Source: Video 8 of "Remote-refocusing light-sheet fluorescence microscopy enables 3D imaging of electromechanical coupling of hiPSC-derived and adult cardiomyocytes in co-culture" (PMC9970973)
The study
The authors place freshly isolated adult rat left-ventricle cardiomyocytes (adult-CM) on a layer of human induced pluripotent stem cell-derived cardiomyocytes (hiPSC-CM) and image them in 3D, to study how the two cell types interact, at different co-culture durations and with or without a drug that uncouples contraction from calcium.

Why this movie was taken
It is the drug-treated example, a day 1 (about 24 h) co-culture in para-nitroblebbistatin (NBleb, 25 µM), a myosin inhibitor. No electrical pacing is applied. Green is Fluo-4, a calcium indicator loaded into both cell types (brighter when calcium rises); magenta is CellMask Orange, a plasma membrane stain. Panels are orthogonal cuts through one volume: YZ (top left), YX (bottom left), XZ (top right). The orange box marks a measurement region in an adult-CM, the blue box one in hiPSC-CM. Acquired at 4 volumes per second; printed clock 0.0 to 14.5 s. Scale bar 20 µm.

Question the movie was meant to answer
With the myosin inhibitor present and no pacing, what do calcium signal and cell shape do over time in each cell type, and how do the two cell types compare?

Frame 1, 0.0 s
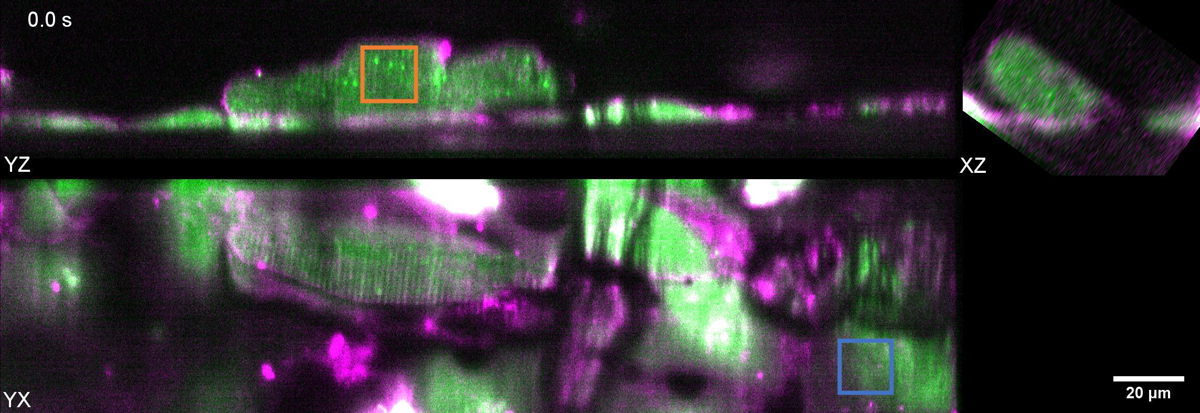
Two heart muscle cells of very different maturity lie in contact here. The rat adult-CM is a thick rod, roughly 90 µm long, resting on a thin, uneven sheet of human hiPSC-CM. Regular cross-striations in the adult cell suggest that its sarcomeres and T-tubules, the membrane inlets that carry excitation inward, remain ordered about a day after plating.

In both types, an action potential normally opens L-type calcium channels. The entering calcium triggers ryanodine receptors to release more from the sarcoplasmic reticulum, and calcium binding to troponin then lets myosin pull on actin. hiPSC-CM commonly fire spontaneously, whereas healthy adult ventricular cells usually stay quiet until stimulated. NBleb holds myosin in a weakly actin-bound state, so calcium can cycle with little shortening. Without pacing, the test is whether the hiPSC-CM generate transients, and whether the adult-CM follows through electrical coupling, fires independently or stays silent, without the sheet tugging on it.

The adult-CM is extended, with Fluo-4 signal moderate apart from small bright spots, which could be local calcium release or dye trapped in organelles. Fluo-4 varies widely between hiPSC-CM, and the boxed region is dim. Uneven dye loading could explain this, so one frame cannot establish resting calcium or activity in either cell type.

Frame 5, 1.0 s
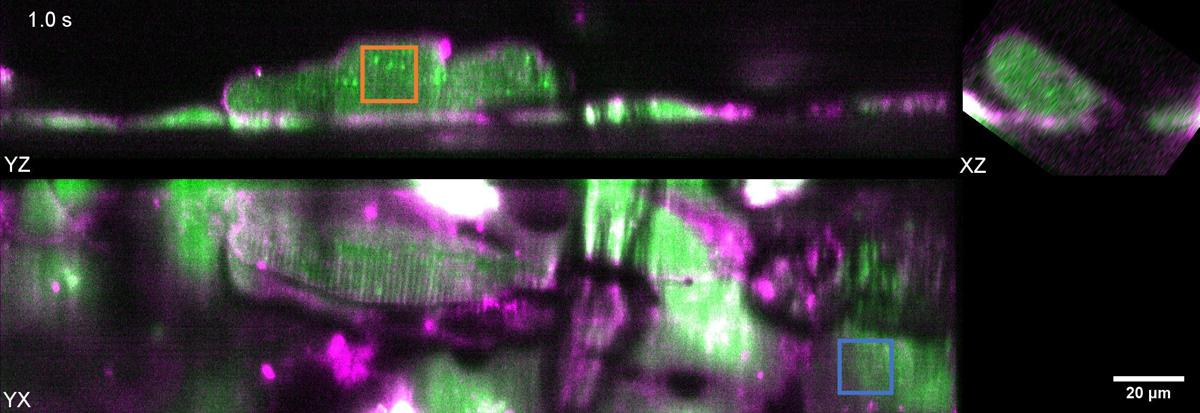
Both cell types stay at rest through this first second. Neither the adult-CM nor the hiPSC-CM sheet shows a cell-wide Fluo-4 rise, and the adult cell keeps its length, outline and striation pattern. With no calcium transient, there has been nothing to drive contraction, so this stillness does not yet test NBleb. Volumes taken every 0.25 s should catch most of an hiPSC-CM transient, which typically lasts several hundred milliseconds, though a brief adult rat transient would be sampled only once or twice. Spontaneous hiPSC-CM beats are often more than a second apart, so the sheet may simply be between beats.

Several bright spots in the adult-CM remain in roughly the same places. Calcium sparks last only tens of milliseconds, so these persistent spots are more likely dye held in organelles, probably mitochondria or other compartments, than local release. The unequal brightness among hiPSC-CM also persists, which favours differences in dye loading or thickness over cells caught mid-transient.

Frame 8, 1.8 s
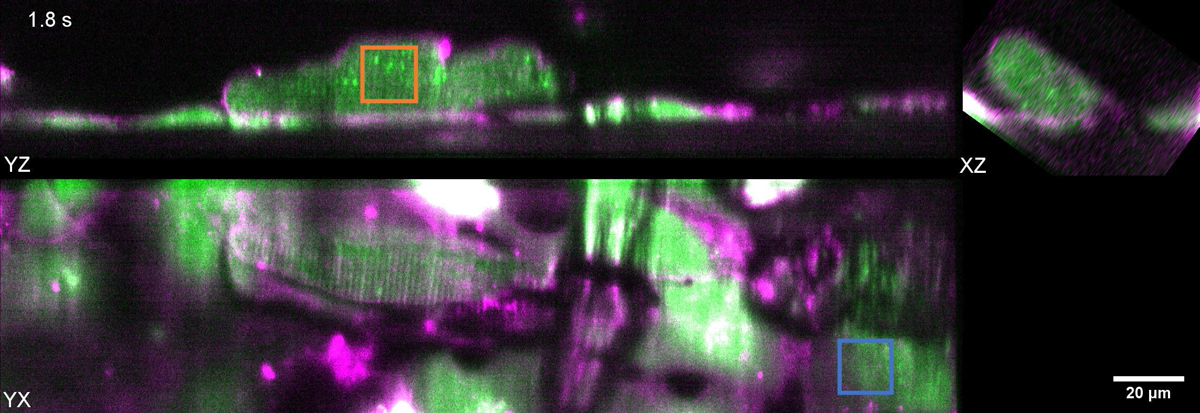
Both cell types remain at rest. Fluo-4 shows no cell-wide rise in the adult-CM or any hiPSC-CM in view, including the boxed regions, beyond the small flicker between volumes, and the adult cell's ends, outline and striations stay where they were. The quiet period now spans nearly 2 s, so if the sheet is pacing itself, its interval is at least about that long, which is still within the range seen in other hiPSC-CM cultures.

The adult-CM's silence fits a healthy ventricular cell, in which the inward-rectifier potassium current usually holds the membrane near its resting potential. It also shows no propagating calcium wave, the usual sign of an overloaded sarcoplasmic reticulum in an isolated adult cell. Because the hiPSC-CM have not fired either, the adult cell's silence says nothing yet about electrical coupling, and NBleb's effect on shortening is still untested.

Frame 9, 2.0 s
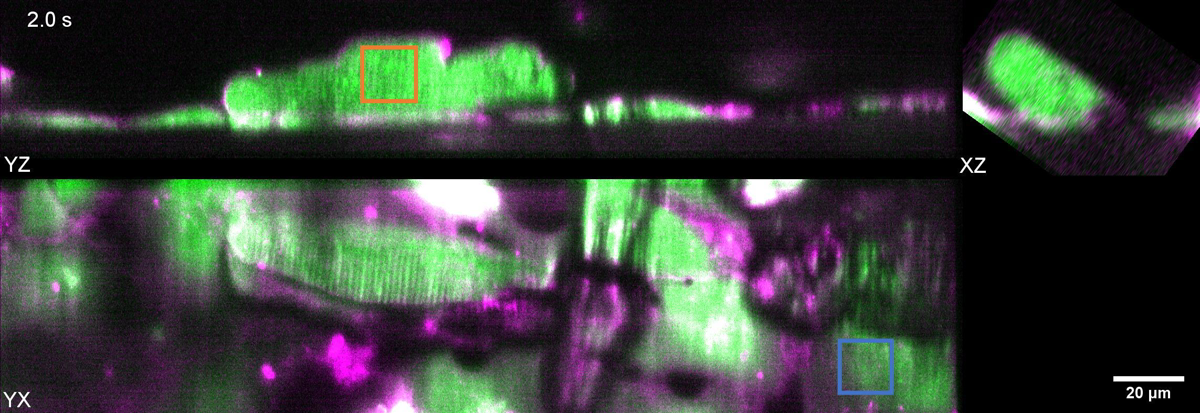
The adult-CM and the hiPSC-CM have both raised calcium within one volume interval, the first transients in this movie. In the adult cell, Fluo-4 climbs by about 60% from end to end and through its depth, submerging the persistent bright spots. Spontaneous calcium waves in adult myocytes usually travel at about 100 µm/s, so one starting at a single site would cover only around 25 µm in this time. The near-synchronous rise therefore favours an action potential, with T-tubules triggering ryanodine receptors across the cell.

The boxed hiPSC-CM, roughly 85 µm beyond the adult cell's tapered end, gain about 15%, far more than the scattered glow reaching empty regions. Shared excitation, perhaps through gap junctions, is the simplest reading, but one volume cannot say which cell type fired first. The brightest hiPSC-CM are too near saturation to report a rise.

Movement is slight, as NBleb should allow. The adult striations keep their spacing, while the tapered end moves inward about 0.2 µm and the sheet beyond it shifts about 0.3 µm toward the adult cell, probably a residual twitch.

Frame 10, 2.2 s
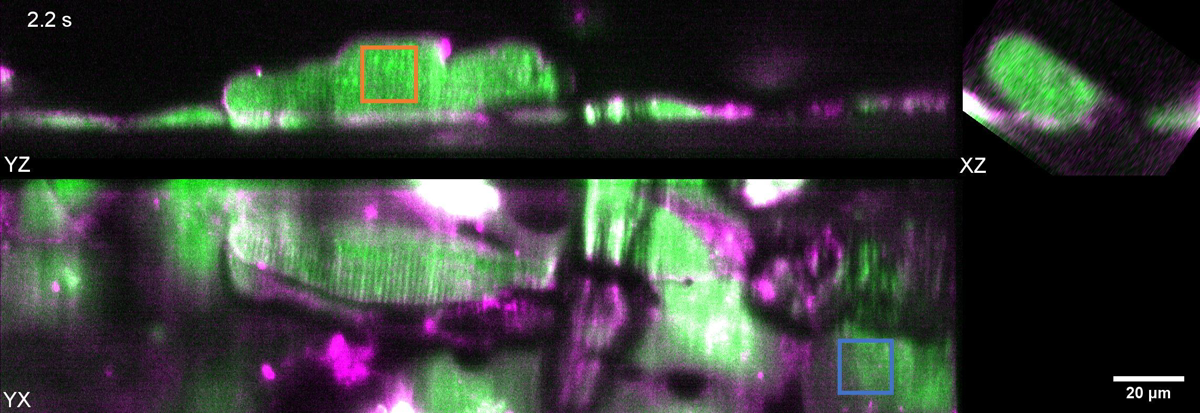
The adult-CM is already clearing the calcium it released, while the boxed hiPSC-CM hold theirs. Adult Fluo-4 has lost about a third of its rise along the whole cell within one volume, and the persistent bright spots stand out again. In rat ventricle, the SERCA pump returns most calcium to the sarcoplasmic reticulum while sodium-calcium exchange expels a smaller share, so a fast decline suggests working reuptake. The boxed hiPSC-CM stay at their peak instead. That difference in timing shows a transient of their own, because light scattered from the adult cell would fade in step with it. A later, longer transient is expected of immature cells, in which poorly developed T-tubules leave release to spread inward from the surface (PMC10060306).

The sheet has sprung back to within measurement noise of its earlier position, although calcium is still raised in both cell types. The displacement was therefore very brief. The adult striations have kept their spacing, so NBleb is probably preventing almost all the shortening this calcium would normally drive.

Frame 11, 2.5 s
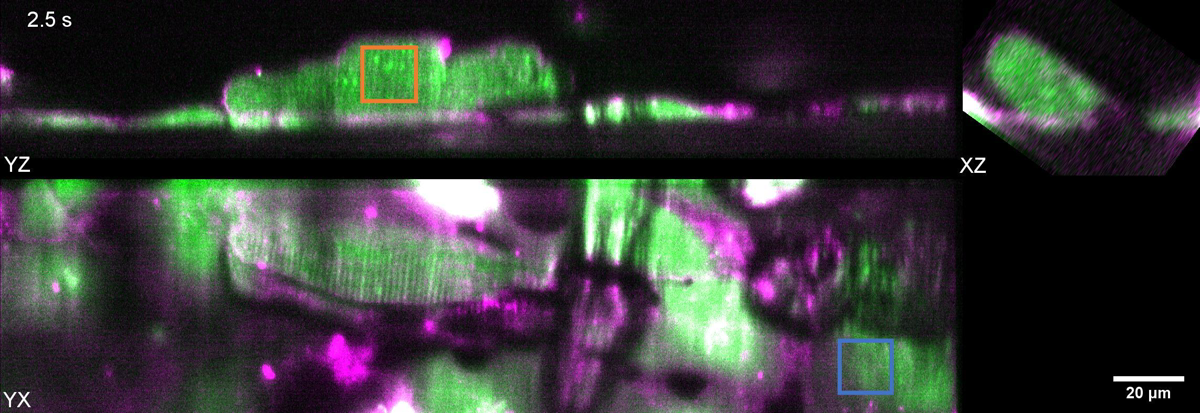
The adult-CM continues to remove calcium from its cytosol at much the same pace as before. Fluo-4 dims along the whole cell to about 40% of its initial rise, half a second after release. The steps so far fit one steady removal process, without a clear change from a fast to a slow phase. SERCA and sodium-calcium exchange probably drive it, with calcium unbinding from buffers and Fluo-4 stretching the curve. The persistent spots stand out more clearly against the dimming cytosol, supporting dye held in organelles rather than release sites.

The boxed hiPSC-CM have begun to recover too, but still keep roughly three quarters of their rise. Slower recovery fits their less mature release and reuptake machinery.

The adult cell's ends, outline and striations are in place, and the sheet has stayed where it returned to. In both cell types calcium remains raised without sustained shortening, which fits NBleb blocking myosin downstream of calcium.

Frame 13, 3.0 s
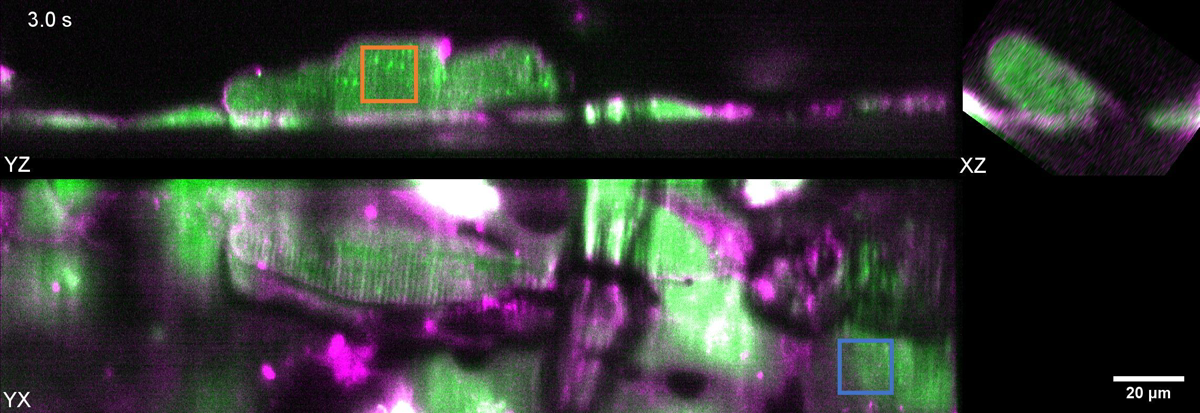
The adult-CM is approaching the end of its recovery. Fluo-4 dims in steadily smaller steps along the whole cell and, about 1 s after release, retains roughly a sixth of its rise. That is expected as SERCA and sodium-calcium exchange work on a shrinking load. No second release or wave follows, so this first transient has not set off repetitive firing so far.

The boxed hiPSC-CM lag behind, with about two fifths of their smaller rise still remaining. The two cell types were excited together but clear calcium at different speeds: the adult cell fell to half in about 0.4 s, whereas the hiPSC-CM need roughly twice as long.

The adult cell's ends and striation spacing match those before the transient, and the sheet does not move again. Apart from the brief twitch during release, calcium has cycled in both cell types with little mechanical effect, as expected if NBleb keeps most myosin from pulling on actin.

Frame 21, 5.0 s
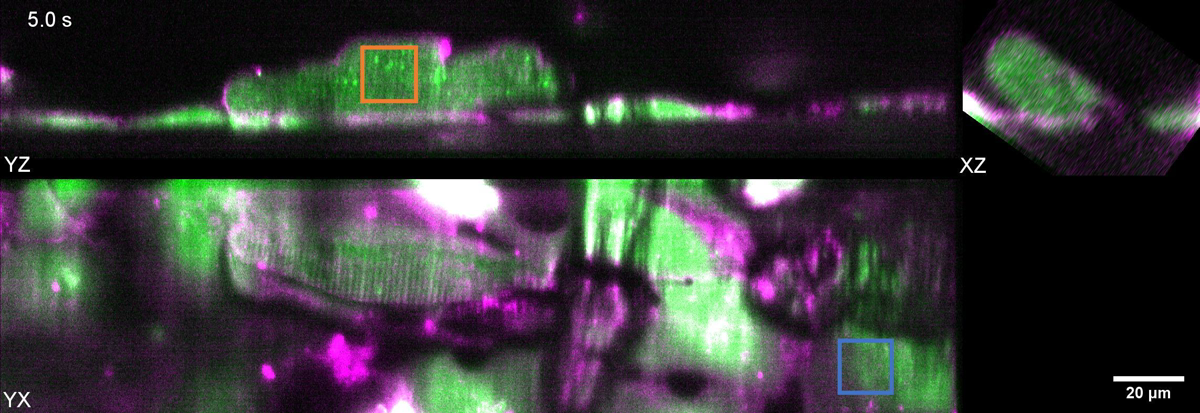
Both cell types return to rest. Fluo-4 in the adult-CM loses the last of its transient early in this interval and then stays low, with only flicker between volumes. The boxed hiPSC-CM take longer to settle but also reach a steady level slightly above their starting one. Removal has caught up with release and leak in both, and the adult cell shows no propagating wave that would suggest an overloaded sarcoplasmic reticulum.

Neither cell type has fired again for about 3 s, so their shared transient was either an isolated event or one beat of a slow rhythm. That both fall silent together fits a common excitation: a sheet beating faster on its own, or an adult cell firing alone, would have shown itself by now.

The adult cell's ends, outline and striations are unchanged, and the sheet does not move. With no new calcium rise, this adds nothing to the test of NBleb.

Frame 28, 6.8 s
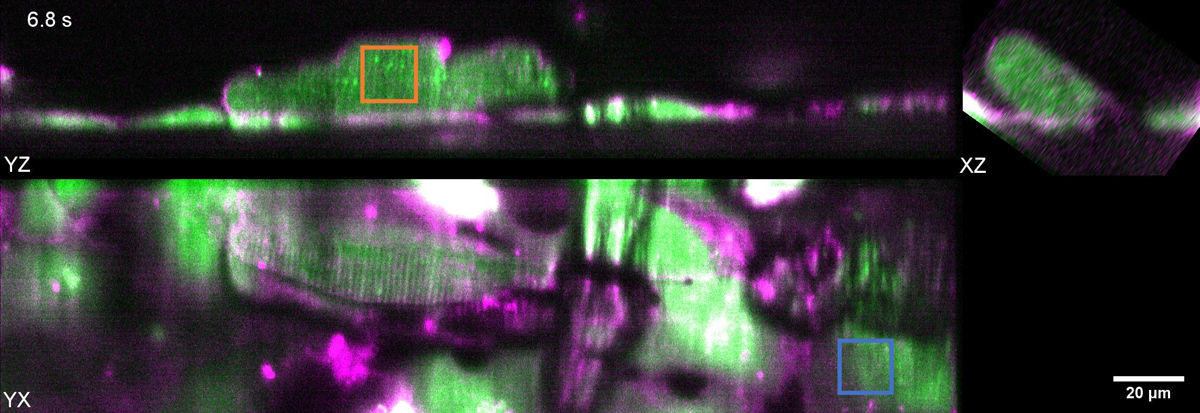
Both cell types stay at rest through this interval. Fluo-4 in the adult-CM and the boxed hiPSC-CM varies little more than between neighbouring volumes. Some cells beyond the adult cell's blunt end brighten slowly, but their membrane stain tends to brighten as well, so a slight change of focus is likelier than a calcium rise. The shared silence has now lasted nearly 5 s. A slow common rhythm and a single isolated discharge explain the record equally well.

Calcium holds steady in the adult cell, with no wave, so pumps and exchangers are balancing leak. A flat baseline says little about when the next action potential will come, because the trigger may be a membrane event or arrive from coupled neighbours.

The CellMask-stained striations, probably T-tubules, keep their spacing right up to the adult cell's end, and neither this cell nor the sheet moves. With neither cell type raising calcium, this is expected with or without NBleb.

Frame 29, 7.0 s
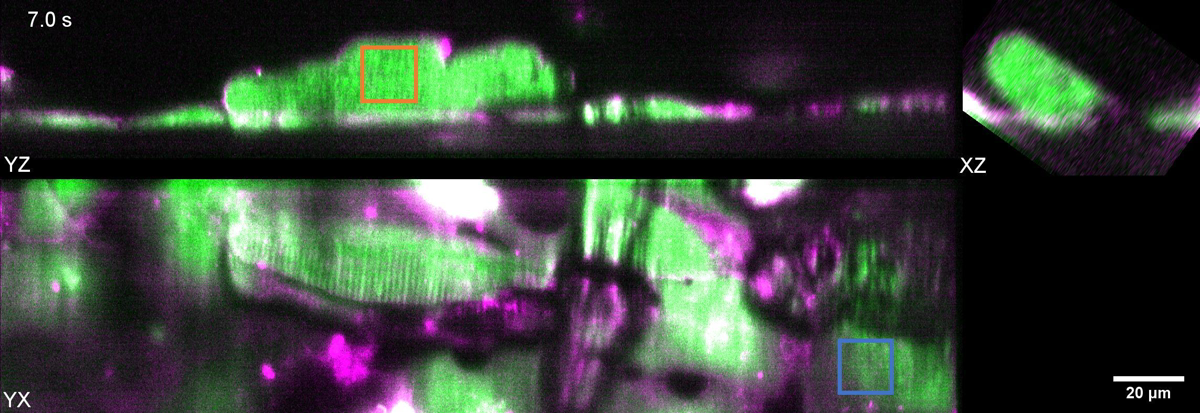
The adult-CM and the hiPSC-CM have fired together again, about 5 s after their first shared transient. Fluo-4 in the adult cell rises by about 60% along its whole length and depth within one volume, again submerging the persistent spots. Release this fast and widespread once more favours an action potential over a single-site wave. The boxed hiPSC-CM rise by about 10% in the same volume. Coincidence in two of two events, separated by a long silence, makes independent firing unlikely and strengthens the case for a common excitation. Which cell type leads cannot be resolved at 0.25 s per volume.

The signal gained directly beneath the adult cell is probably its own light spilling over, so the distant hiPSC-CM are the better witnesses.

The brief twitch also repeats. The sheet beyond the tapered end shifts about 0.3 µm toward the adult cell, and more in places, while that end moves in by about 0.2 µm and the striations hold their spacing. NBleb probably leaves a little myosin active.

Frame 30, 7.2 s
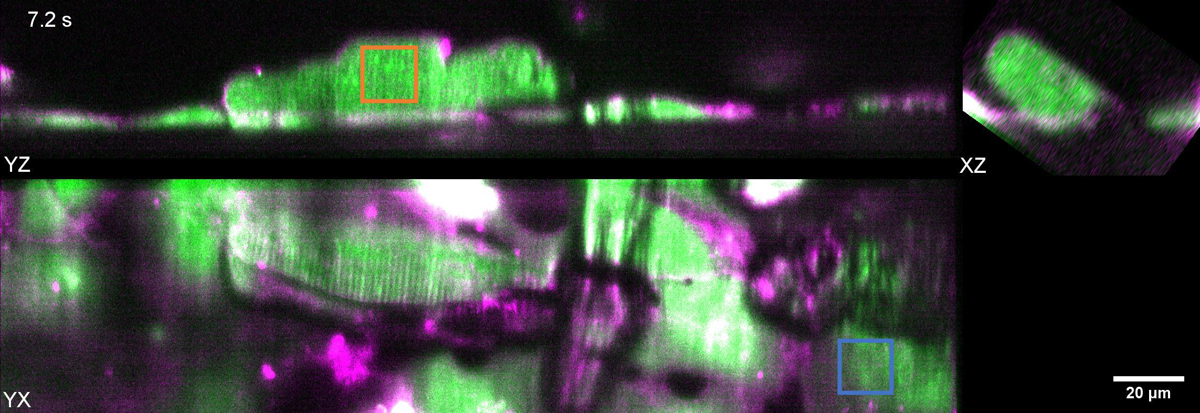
The adult-CM is already removing calcium from its second release, while the boxed hiPSC-CM reach their peak. Adult Fluo-4 falls by about a third of its rise along the whole cell within one volume, and the persistent spots re-emerge. The boxed hiPSC-CM gain slightly more, repeating the later peak of their first transient. Similar timing in both events suggests that SERCA and sodium-calcium exchange cope equally well each time, and that the adult store refilled during the 5 s pause. Sampling every 0.25 s is too coarse to compare peaks closely.

The layer directly beneath the adult cell fades in step with it, which supports spillover there. The boxed region does the opposite, so its signal belongs to the hiPSC-CM.

The sheet has relaxed back to its earlier position and the adult striations keep their spacing. Both cell types still hold raised calcium, so the lack of continued shortening again fits NBleb disabling most of the contraction.

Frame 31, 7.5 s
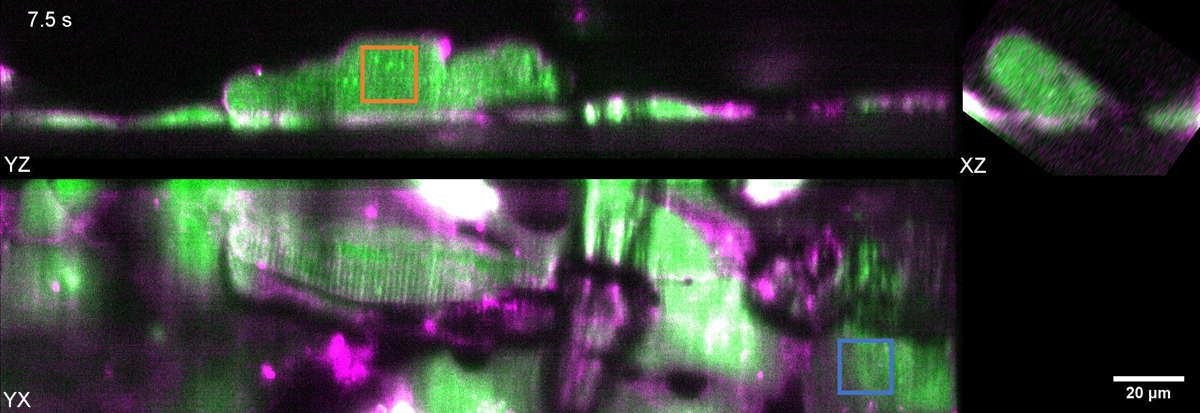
The adult-CM is midway through its second recovery, still lowering cytosolic calcium along its whole length. Fluo-4 has fallen to about 40% of its rise half a second after release, the same point as at this stage of the first transient. This suggests that SERCA and sodium-calcium exchange are working in much the same way each time.

The boxed hiPSC-CM have only begun to decline and keep about four fifths of their rise. Their slower recovery has now appeared in both events, so it reflects their own calcium handling. Two shared discharges also show that excitation reaches both cell types about a day after plating, which points to functional electrical coupling, although a common source outside the field could drive each separately.

The persistent spots keep their positions relative to one another and to the CellMask striations. As internal landmarks they show no visible local shortening or stretch, which fits NBleb blocking myosin while calcium remains raised.

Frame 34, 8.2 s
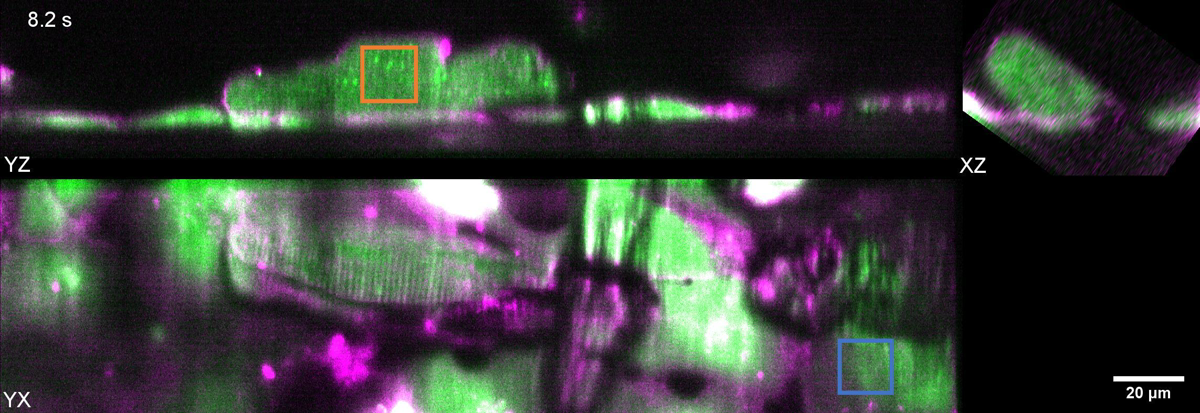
The adult-CM is bringing its second transient toward an end. Fluo-4 falls in shrinking steps along the whole cell and now retains little more than a tenth of its rise, much as it did at the same stage after the first release. The boxed hiPSC-CM still hold about two fifths of theirs, so the slower human cells once more trail the adult cell.

No wave or early second release follows, so the adult cell is not showing the aftershocks expected of an overloaded sarcoplasmic reticulum. Its Fluo-4 remains slightly higher than at this stage of the first recovery, but a small offset could come from dye or focus as well as calcium.

The adult cell's ends, striations and internal bright spots are back in register, and the sheet has not moved since its brief twitch, which is again what NBleb should produce. If the two cell types share a regular rhythm of about 5 s, both should fire again near 12 s; silence then would favour irregular discharges.

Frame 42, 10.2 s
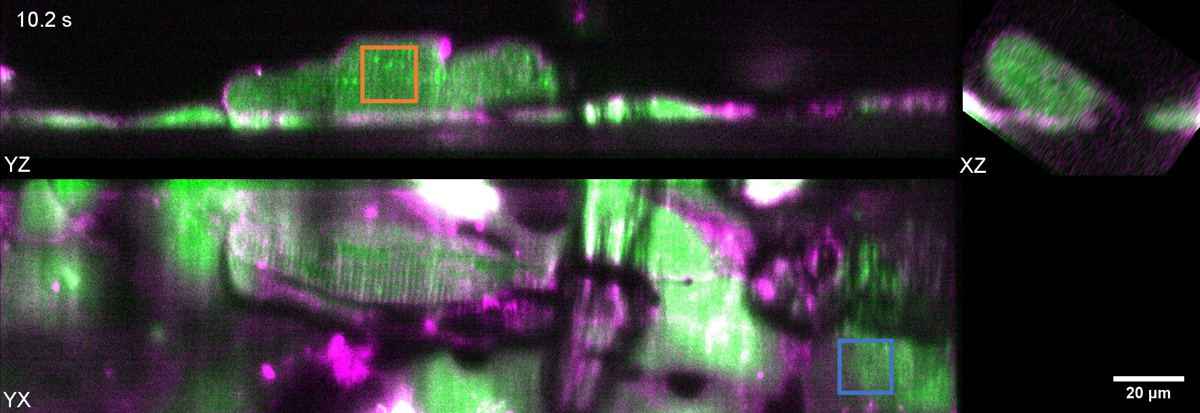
Both cell types settle back to rest through these 2 s. Fluo-4 in the adult-CM dims a little further and then holds steady, while the boxed hiPSC-CM lose the longer tail of their second transient. Both have been silent for about 3 s since they fired, as they were at the same stage after their first shared discharge. Rat ventricular myocytes usually recover their release machinery within about a second, so the pause is probably set by how rarely something excites the membrane, not by a store still refilling. A slow pacemaker among the hiPSC-CM, in view or beyond, would explain why the two cell types pause together, but this record does not locate it.

No wave crosses the adult cell, which again gives no sign of spontaneous release from an overloaded store. Its ends and striations stay put, showing no lasting shortening after two calcium cycles, and the sheet exerts no visible pull. With calcium at rest, this adds no test of NBleb.

